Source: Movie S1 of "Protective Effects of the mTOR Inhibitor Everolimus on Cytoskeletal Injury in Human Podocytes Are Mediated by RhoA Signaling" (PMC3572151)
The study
The authors use cultured, conditionally immortalized human podocytes (kidney filtration-barrier cells), differentiated for about 12 days under growth-restrictive conditions. They injure them with puromycin aminonucleoside and test what the mTOR inhibitor everolimus does to cell shape, actin, adhesion, migration and RhoA signalling.

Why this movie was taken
It is part of the basic description of the cells before any drug treatment, a live companion to images of fixed cells stained for actin. The cells are untreated controls. It is phase contrast only, with no fluorescent marker, so grey levels do not report any particular protein. There is a single panel, an enlarged region cropped from a larger field. Cells were kept at 37°C in a sealed chamber. The printed clock runs from 0 to 450 sec over 6 frames (about 90 s apart if evenly spaced). Scale bar (white, top left) 25 µm.

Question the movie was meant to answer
How do the shape and surface of untreated differentiated podocytes behave over several minutes?

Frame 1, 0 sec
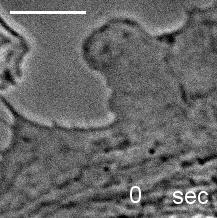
In the kidney, podocytes wrap glomerular capillaries with interdigitating foot processes and must hold their shape against filtration pressure, a job that depends on actin. In culture, differentiated human podocytes become large and irregular, with short rounded and long spindle-like projections (PMC4109136); this crop shows only part of such flat, spread cytoplasm. Generally, branched actin polymerising under Rac and Cdc42 pushes thin lamellae outward, while RhoA-driven myosin II tensions stress fibres anchored at focal adhesions. The balance sets whether an edge advances, holds or retracts. This movie asks how much an untreated cell remodels its margin over minutes, the baseline for later injury and everolimus work.

At the start, the podocyte margin already combines different edge states around a cell-free gap. A broad, rounded lobe about 20 µm across bulges into the gap with a dark, probably thickened or ruffled rim, as expected of a lamellipodium. Beside it the margin is scalloped and thin, and further along it forms a smooth concave arc, the shape of an edge pulled taut between adhesions, probably by a contractile actin cable. On the lobe's other side a small bay ends in a dark node, and a faint line runs inward from it, either a fold or a border with a neighbouring cell. Deeper in the cell body, long parallel striations probably reflect stress-fibre bundles or surface folds, and small dark granules are likely vesicles or other organelles. Phase contrast cannot identify any of these molecularly, and one still cannot show which edges are moving.

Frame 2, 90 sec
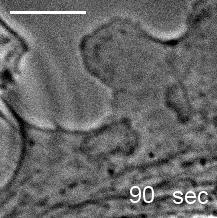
The untreated podocyte is remodelling both its upper surface and its margin within 90 s. Just behind the concave arc, patchy dark segments have given way to a closed, scalloped contour about 18 µm long, and a short dark mark deeper in the sheet has become a second, smaller loop. These are probably circular dorsal ruffles: ridges of membrane raised by branched actin, which in other cells can drive macropinocytosis and membrane recycling, and whose dark phase-contrast rims coincide with actin maxima in fibroblasts (PMC4289068). A membrane fold or a shallow depression could look similar. Some patches grouped earlier with the granules may therefore have been an early ruffle, while compact dots nearby persist.

Different stretches of edge behave independently. The lobe's side creeps out by about 1 µm, and the scallops beside it smooth out. The bay on its other side rounds and deepens by about 2 µm, consistent with local contraction. The largest margin change is a retraction: a second rounded, apparently cell-free space widens by roughly 3–6 µm and lengthens by about 12 µm as the bordering cytoplasm withdraws. The striations nearest that space appear to slide about 2 µm away from it, as if drawn inward with the retreating edge, while those farther away hold still. The opposing cell's edge across the gap does not move.

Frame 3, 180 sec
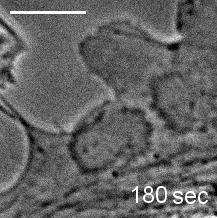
The podocyte's circular ruffles are expanding as travelling fronts. The loop behind the arc grows from about 19 × 13 to 27 × 22 µm, its rim moving out by roughly 3–6 µm in 90 s. The second loop lengthens from about 12 to 19 µm, and its deeper side no longer closes. Such growth favours dorsal ruffles over static folds or depressions, probably with actin assembling ahead of the rim and disassembling behind it. The fronts approach but stay separated by a narrow strip.

Where the larger ring reaches the margin, a thin lamella advances about 4–5 µm into the gap, straightening that half of the arc, while the other half holds. The two may share protrusive signalling, though this is only a spatial coincidence so far. The lobe barely advances, but a dark line now lies inside its upper edge, perhaps a ruffle folding back.

The upper bay narrows by about 3 µm because its far wall pushes in, while its floor and dark node are drawn another 1 µm or so inward; protrusion and probable contraction thus work a few micrometres apart. The separate cell-free space widens another 2–3 µm, and a nearby granule and the closest striations shift with its retreating edge. The opposing cell across the gap begins to withdraw by about 2 µm. The more distant striations stay in place.

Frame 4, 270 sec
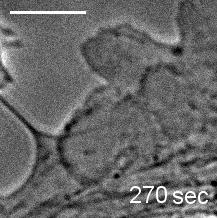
The podocyte's two ruffle fronts have collided and fused. Where they faced each other, both rims and the strip between them have faded almost to background, leaving one scalloped outer contour with a cusp at the meeting point. On fibroblasts, colliding circular dorsal ruffles behave the same way: the facing fronts annihilate and the remaining parts merge into one larger ring (PMC4289068). This argues further against static folds. It does not settle the mechanism, because an excitable wave with a refractory zone would lose its facing fronts and a model of bistable actin fronts also predicts fusion into one ring (PMC5481797). The outward-facing rims still travel about 3–4 µm, while the rim nearest the striations becomes fainter.

The lamella beside the larger ring advances again, by roughly 3–5 µm, partly filling the notch below the lobe. This strengthens the spatial link between ruffle and protrusion, but the cause remains unproven. The lobe itself holds to within about 1 µm.

Elsewhere the cell withdraws: the separate cell-free space widens 2–3 µm, and the cytoplasmic strand bordering it thins to a single dark line. Across the gap, the opposing cell edge retracts several micrometres, leaving short projections, possibly retraction fibres. The striations largely persist.

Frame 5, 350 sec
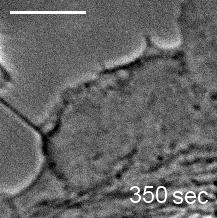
The podocyte loses its broad lobe while the fused ruffle front is spreading toward that margin. The lobe's upper edge falls back by up to about 13 µm in 80 s, the fastest shape change so far, leaving a thin spike that reaches the old margin and is probably a retraction fibre still anchored to the dish. The bay next to it deepens by a further 1–5 µm, continuing its steady withdrawal. A dark, taut edge now borders the gap. Along the smaller ring's part of the front, this edge lies only about 3–4 µm beyond the earlier ruffle contour, but near the cusp it lies about 10 µm beyond, with dark patches just behind it that may be the front itself. Perhaps the sweeping front dismantled the lobe's actin or loosened its adhesions; myosin-driven recoil or folding back of the lamella could look the same, and the order of front arrival and collapse cannot be read within this interval.

Beside the larger ring, however, the lamella advances another 5–7 µm and fills the notch. Approach of the ruffle thus accompanies both protrusion and collapse, so the link suggested earlier cannot be simple promotion of protrusion.

The side rim travels about 5 µm and meets the edge of the separate cell-free space, which widens another 2 µm. The intervening cytoplasm narrows to one dark line. The striations persist.

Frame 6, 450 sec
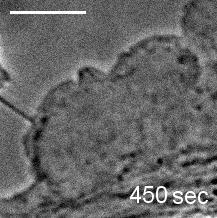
The podocyte switches back to protrusion along much of the margin near the fused ruffle front. A broad, rounded lobe grows out by about 4–6 µm in 100 s, but its centre of growth lies about 10 µm from the centre of the lost lobe, over its flank and the neighbouring bay, which it fills. Only about 30% of the area given up in the collapse is covered again, and the new edge reaches the old spike's tip. The margin can thus protrude again quickly at the lobe's base and flank, but the movie does not show whether adhesions under the rest of the old lobe were lost. Beside it the lamella advances another 3–5 µm, and a small, dark-rimmed fold rises between them, probably a peripheral ruffle. On the new lobe's deep side the dark contour also shifts about 4 µm away from the old node, so the probable front is still travelling there.

At the cell's side, the dark rim shifts outward by about 3–4 µm and a thin lamella now extends beyond it into the separate cell-free space, locally reversing that space's widening by 2–6 µm. Perhaps the travelling actin front becomes an ordinary leading edge on arrival, with Rac–Arp2/3 assembly the likely driver; in fibroblasts, dorsal-ruffle fronts reaching an edge usually stall or reverse instead (PMC4289068), and independent edge cycling remains possible.

The inner rim survives only as fragments, while the striations persist.

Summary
Differentiated podocytes shape themselves through branched-actin protrusion, actomyosin tension and adhesion; this movie shows the resulting movements, not the molecules. At 0 sec the cell combined a broad lobe, a smooth concave edge and a striated interior. By 90 sec two closed contours, probably circular dorsal ruffles, had formed on the thin cytoplasm. They expanded by 180 sec and had fused by 270 sec, losing the rims that faced each other. The larger ring's outer rim moved about 15 µm between 90 and 450 sec, roughly 2.5 µm/min, consistent with a travelling actin front, though slower than the roughly 7 µm/min of dorsal ruffles on patterned fibroblasts (PMC4289068). A lamella beside it advanced in every interval from 180 sec. The bay beside the lobe deepened steadily to 350 sec, when the old lobe had also collapsed, leaving a spike. By 450 sec a new rounded lobe had grown over the old lobe's flank and the bay, while about 70% of the lost area stayed cell-free. A second cell-free space widened until 350 sec, then was partly refilled by a thin lamella. The striations, possibly stress-fibre bundles, persisted; those nearest that space slid roughly 5 µm inward, while the distant ones moved less than 2 µm.

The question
Untreated differentiated podocytes are dynamic over minutes: ring-shaped surface ridges form, spread and merge, while neighbouring stretches of margin protrude, hold or retract independently. The movie answers this clearly for the region shown. Surface change is clearest at 90, 180 and 270 sec, and margin change at 270, 350 and 450 sec. It answers only partly for podocytes in general, because this is one cropped region with six time points, and how often such ruffles occur is unknown. Phase contrast supports the dorsal-ruffle reading through shape and motion, but cannot show actin, Rac or RhoA activity. Nothing here tests injury or everolimus.

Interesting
1. The ruffle fronts fused with loss of their facing rims (180–270 sec), as colliding dorsal ruffles do on fibroblasts (PMC4289068). This suggests a self-propagating actin front, but fusion alone cannot separate an excitable wave with a refractory zone from a bistable front (PMC5481797), and simple merging of membrane ridges is possible. Moderately sure of a travelling front, not of its type. Test: image LifeAct and a PIP3 sensor every few seconds across many collisions, asking whether actin inside the ring returns to the outside level.

2. The front travelled far through thin cytoplasm, but its inner rim faded and fragmented beside the striations (270–450 sec), although one end still advanced about 3 µm by 350 sec. Contractile bundles or greater thickness might block propagation. Low to moderate confidence. Dorsal ruffles in mouse fibroblasts do not need myosin II (PMC3080874), so a test is feasible: label actin and myosin II, then inhibit ROCK or myosin and see whether fronts cross.

3. The lobe collapsed as the front spread toward it, then protrusion resumed in a shifted position (350–450 sec). The front may reset the margin by redistributing actin or membrane, but independent edge cycling could coincide, and the order of front arrival and collapse was not resolved. Low confidence from one event. Test: correlate front arrival with edge velocity in many cells at intervals of a few seconds, imaging paxillin for adhesions and triggering Rac locally with light.

